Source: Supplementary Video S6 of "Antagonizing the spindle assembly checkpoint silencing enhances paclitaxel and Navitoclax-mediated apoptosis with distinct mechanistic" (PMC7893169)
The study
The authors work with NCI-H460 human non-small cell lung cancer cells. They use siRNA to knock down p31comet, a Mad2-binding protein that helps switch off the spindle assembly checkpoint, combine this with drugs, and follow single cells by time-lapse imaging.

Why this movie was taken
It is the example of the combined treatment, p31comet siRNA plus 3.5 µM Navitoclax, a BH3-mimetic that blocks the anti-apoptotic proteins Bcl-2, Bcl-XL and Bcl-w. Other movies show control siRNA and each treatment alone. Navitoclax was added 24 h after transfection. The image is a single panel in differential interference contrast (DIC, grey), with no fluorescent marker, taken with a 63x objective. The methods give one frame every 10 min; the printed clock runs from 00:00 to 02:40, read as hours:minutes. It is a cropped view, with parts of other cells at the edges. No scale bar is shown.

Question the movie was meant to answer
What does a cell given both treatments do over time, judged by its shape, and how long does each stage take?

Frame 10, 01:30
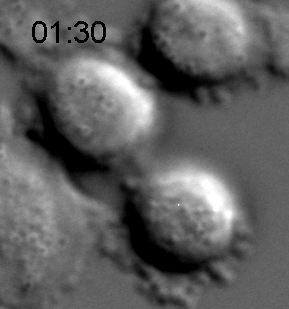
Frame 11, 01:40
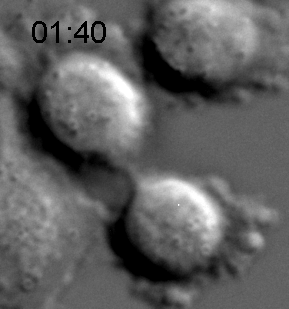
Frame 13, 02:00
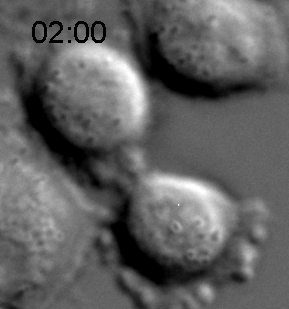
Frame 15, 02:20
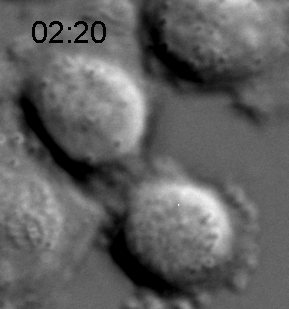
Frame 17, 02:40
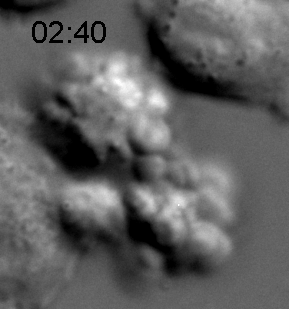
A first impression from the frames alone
Sister daughters collapse one frame apart from different shapes, ending as a near-continuous chain of lobes across the division site. The distal daughter is a compact dome at 02:20 and lobed by 02:30. Its sister is intact and broad at 02:30 and is a cluster of blebs by 02:40. After about two hours of survival past furrowing, the deaths fall within roughly 10 min (at most just under 20 min given the sampling), although the sisters seem to be at different stages of respreading. Known: sister cells often have correlated death times through inherited protein levels. Inference: such close timing could also come from a persistent cytoplasmic bridge passing caspase activity or a small-molecule signal, or from damage spreading by contact from the first cell to die. At 02:30 one rounded lobe lies in the gap, and by 02:40 lobes reach from one sister's remains to the other's. A tapered link was visible earlier (01:40 to 01:50). One pair cannot separate these explanations from chance.

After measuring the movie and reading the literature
Twin cells burst into blebs minutes apart
In one pair of lung cancer cells born from the same division under p31comet knockdown plus Navitoclax, both died about two hours later, one just after the other; the movie shows the order but not the cause, and likeness between new sisters is the simplest, untested, explanation.

What caused this timing could not be tested: that needs many sister pairs compared with unrelated cells, a death reporter and a test of bridge continuity. What is seen is one pair.

The movie follows one NCI-H460 cell given p31comet siRNA and Navitoclax. It divides by 00:30 and its daughters stay rounded side by side for about two hours. The lower daughter is smooth at 02:20 and lobed at 02:30; its sister is whole at 02:30 and lobed at 02:40. The lower cell's outline solidity falls from 0.81-0.89 to 0.65; the upper cell's frame-to-frame change jumps from 13.8 to 36.3. No frames repeat. The order is real, with a lag between zero and twenty minutes. Not every measure agreed: solidity missed the upper collapse, a lobedness score missed both, and the softer last frame also changes the left neighbour's box.

Two details are weaker. The upper cell looks flatter before it dies, but a grey-level shift explains part of that. The "chain" is lobes meeting in projection; they still split into three bodies, and no midbody is resolved.

Across all movies, 2 of 5 sister pairs collapse within one frame. The other close pair is from a second division under p31comet siRNA, about 50 min after separation. Three do not: about 70 min apart, at least 8 h apart with some tracking uncertainty, and one in which a sister lived on to divide. Both close pairs died soon after division. Shared inheritance would give that, and a cisplatin lineage study found correlated sister death times unexplained by proximity. But young sisters are also adjacent and perhaps still bridged, so five pairs in mixed treatments cannot separate these causes.

Chance remains open: spots read by eye from Fig 5f suggest a 4-5% match within 20 min, for a pair chosen for display. Contact spread is not favoured, since a neighbour stays intact and a living p31comet cell lies beside its dead sister for hours; yet a touching cell of unknown lineage lobed one frame before the close p31comet pair. Bridge signalling is neither shown nor excluded.

The paper already says both daughters die about 2 h after division. Its Fig 5g omits 02:30 and its plots follow the first daughter to die. Only the order and lag in this one pair are left as new, a small addition to a known pattern. Scoring both daughters in the existing 72-h recordings would be the cheap next step.

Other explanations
1. Coincidence, about 20%. FOR: one pair, chosen for display; three spots in Fig 5f near 2 h. AGAINST: from 16 spots read by eye, random pairs fall within 20 min in 4.2%; lognormal 5.3%, or 3.9% given a first death near 2 h. These are rough: only the first daughter to die is plotted.
2. Contact or released-factor spread, about 10%. FOR: the first sister's lobes reach towards the second; in S3 a touching cell lobes at 19:10, one frame before both granddaughters. AGAINST: the left neighbour is intact, though for only one frame after the second collapse; in S3 a living sister lies beside remains for about 4 h in sampled frames; in S5 a lobed cell lies near one that stays flat for 8 h.
3. Signal through a persistent cytoplasmic bridge, about 6%. FOR: close daughters, material in the gap, and an age at which abscission may be incomplete (established knowledge). AGAINST: no midbody or continuity resolved; a thin strand in S5 spans sisters dying about 70 min apart, weak because it may be a retraction fibre.
4. Field-wide shock or imaging artefact, about 2%. FOR: softer last frame, grey-level shift in frames 15-16 and the left-box change at frame 17. AGAINST: lobes are plain in the images and neighbours keep their shape.
Remaining about 2%: unlisted.

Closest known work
Nearest opened: PMC7893169 (source; passages), same cell, both daughters dead about 2 h after division. Left as new: only the order and the lag of under 20 min in this one pair.
PMC6299096 (opened by passages): sister apoptosis times correlate (rho about 0.64, 93 pairs) in cisplatin-treated colon cancer cells, not explained by proximity. Same principle; drug and cell type differ.
PMC6303304 (abstract only): division and apoptosis timing with sister correlations in micro-trenches; not opened.
PMC6039982 (abstract only): lineage correlations in A549 cells under yessotoxin; not opened.
PMC4506520 (abstract only): post-mitotic apoptosis in SAC-impaired cells; not opened, sister timing unknown.
PMC4496347 (abstract only): gap-junction bystander apoptosis after photodynamic injury; a different trigger.
The one bridge search returned no paper on death passing through a midbody bridge; that is a limited search, not proof of absence. Recalled, not found or tested: Spencer 2009; Bhola and Simon 2009.

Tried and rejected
A smoothed-Laplacian lobedness score did not separate collapsed from intact cells even where collapse is obvious; no null is drawn from it. Bright-region solidity worked for the lower sister but not the upper. Frame difference for the lower sister is dominated by movement. Bright-area growth as respreading was rejected as a clean measure because background and the left neighbour shift too. Whole-frame registration jumps before frame 15 follow moving cells and were not read as stage drift. A continuous chain was rejected: thresholding leaves three bodies. A general claim that sisters under this treatment die together was rejected: one pair in this condition, and 3 of 5 pairs overall are not close. Correction on rereading: the upper sister's change at frame 16 (13.8) is near, not at, the series minimum (13.5 at frame 2).

